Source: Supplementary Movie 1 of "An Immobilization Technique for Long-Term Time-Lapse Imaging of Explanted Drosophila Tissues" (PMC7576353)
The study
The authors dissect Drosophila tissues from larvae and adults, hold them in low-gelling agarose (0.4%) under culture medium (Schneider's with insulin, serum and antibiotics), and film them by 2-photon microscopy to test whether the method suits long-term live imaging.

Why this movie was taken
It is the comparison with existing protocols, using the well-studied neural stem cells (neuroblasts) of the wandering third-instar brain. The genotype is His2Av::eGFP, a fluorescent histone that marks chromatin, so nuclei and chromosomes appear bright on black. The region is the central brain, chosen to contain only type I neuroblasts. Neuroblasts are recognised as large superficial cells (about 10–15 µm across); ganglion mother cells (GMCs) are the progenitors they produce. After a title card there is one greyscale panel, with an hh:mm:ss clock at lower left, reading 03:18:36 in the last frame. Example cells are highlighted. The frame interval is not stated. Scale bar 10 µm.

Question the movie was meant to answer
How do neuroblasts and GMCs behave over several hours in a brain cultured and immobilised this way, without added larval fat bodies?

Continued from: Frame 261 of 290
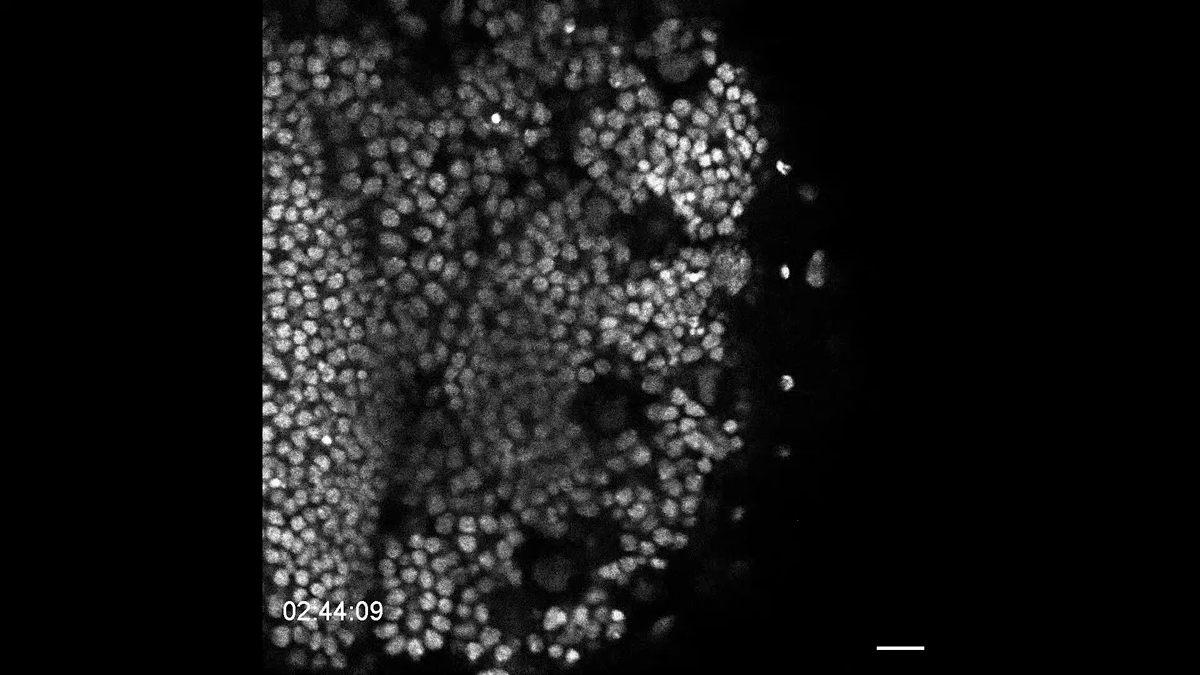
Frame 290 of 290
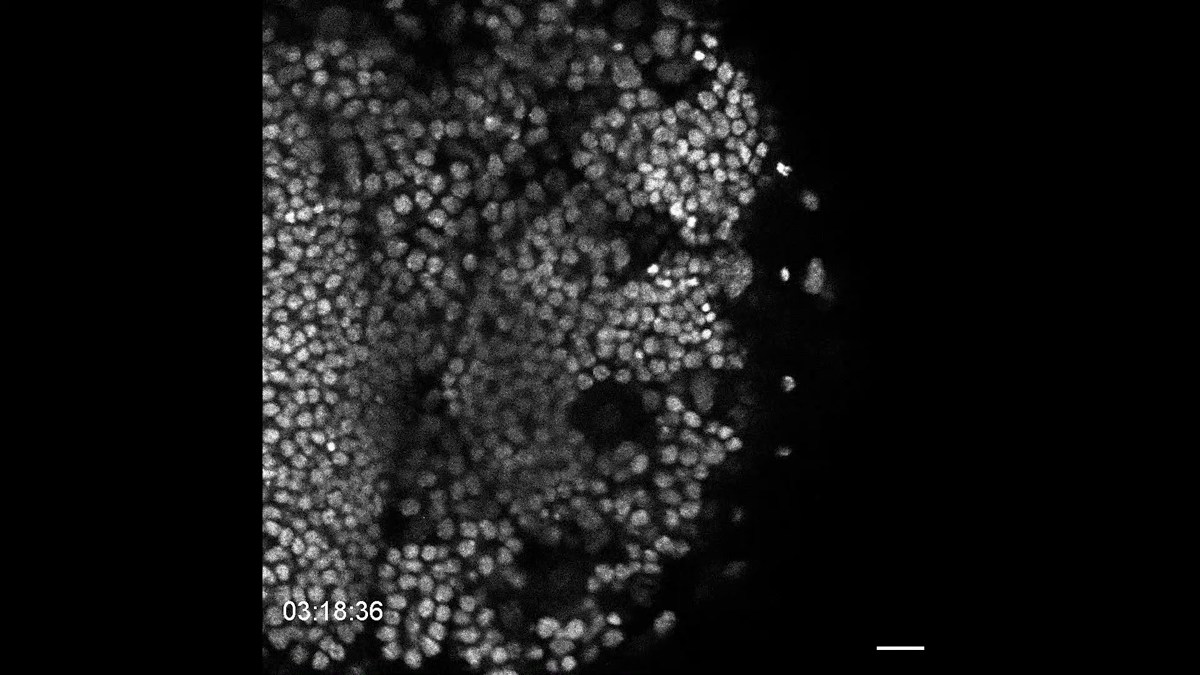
The stem cells still divide after three hours. In the large gap inward of the authors' GMC, the neuroblast keeps a round nucleus of 7–8 µm until 2 h 58 min; its chromatin is patchy at 3 h, and from 3 h 02 to 3 h 06 min only a small, ragged clump remains in dark cytoplasm, fitting spindle capture. At 3 h 08 min a small chromatin body lies 4–5 µm away with only a faint trace at the old site, so anaphase probably came just before; the body broadens into a faint nucleus by 3 h 18 min. Its previous plate dissolved at about 2 h 07 min, so its cycle took about one hour, within the 45–90 minutes typical of neuroblasts (PMC8491657).

Near the lower edge, the neuroblast in its third mitosis reappears as a compact body at 2 h 48 min and swells to a broad nucleus by about 3 h, some 80 minutes after its last exit. Its neighbour, which divided at 1 h 48 min, turns patchy at 3 h 12 min and then fades without a visible plate: renewed mitotic entry or drift.

Beside the speckled nucleus, which never aligned and so is probably glial, two compact bodies stay bright from 3 h 06 min without decondensing, suggesting apoptotic remnants rather than GMC daughters.

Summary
Type I neuroblasts renew themselves while budding off GMCs, whose terminal divisions yield neurons or glia. His2Av::eGFP follows their chromosomes and nuclei, but not polarity or cell boundaries.

At least eleven probable mitoses occur in about eight likely neuroblasts. One near the lower edge divides three times: anaphase at about 10 min and 1 h 26 min, and a third mitosis between 2 h 40 and 2 h 48 min. A pair shares the large gap: one shows anaphase at 36 min and rebuilds a 6 µm nucleus by 48 min; the other has mitoses at about 2 h 07 min and 3 h 07 min. The authors' neuroblast at the lobe margin, marked from 30 min, condenses its chromosomes from 1 h 07 min, aligns them by 1 h 13–19 min, shows two sets nearly 8 µm apart at 1 h 21 min and has an interphase nucleus by 1 h 33 min. Five small cells separate two similar chromatin sets, at about 36 min, 52 min, 1 h 07 min, 1 h 15 min and, in the authors' GMC, 2 h 07 min; that GMC's daughters both reach nearly 4 µm. A few progeny nuclei probably die.

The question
The movie largely answers it. Neuroblasts repeatedly enter mitosis, separate chromosomes and re-form nuclei (frames 51–68, 71–106, 121–193, 226–246 and 265–290), and GMCs complete near-equal separations (frames 96, 110, 121–125 and 231–238). The cell followed through three mitoses repeats after about 77 and 80 minutes, and a gap neuroblast after about 60. In other work cultured type I neuroblasts divide every 1.3 h (PMC3832664), so at least these two keep a normal tempo over 3 h 18 min without added fat bodies. No mitotic arrest or rise in condensed nuclei appears.

There is no fat-body control, and drift through one section hides cells. Sister sets of some neuroblasts are seen (frames 96, 145 and 216), but only one of each pair can be followed, so unequal division remains an inference. Cell growth, cytokinesis and daughter fate cannot be read from the histone.

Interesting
Neuroblasts in the same explant differ in tempo. Two repeat mitosis after 60–80 minutes, yet the authors' neuroblast shows no second mitosis in nearly two hours after its anaphase, and the other gap neuroblast none in about 90 minutes before it fades. The difference is fairly clear for the authors' cell; its cause is not. Lineage identity, approaching cell-cycle exit or local light damage could explain it. Volumetric imaging with lineage markers and a cell-cycle reporter, with and without fat bodies and at lower laser dose, would test it.

Renewed neuroblast nuclei bend after mitosis: one became cupped around 1 h, another notched by 1 h 45 min. The shapes are clear, their cause is not. An apical centrosome's microtubules or crowding neighbours could push the envelope. Imaging lamin with centrosomes and membranes, then depolymerising microtubules, would separate these.

Compact bright fragments persist among progeny beside the probable glial nucleus from about 2 h 26 min, with more bright bodies at 3 h 18 min. These could be programmed deaths within a lineage or culture damage. Apoptosis is moderately likely. A caspase reporter, p35 expression and freshly fixed control brains would help.

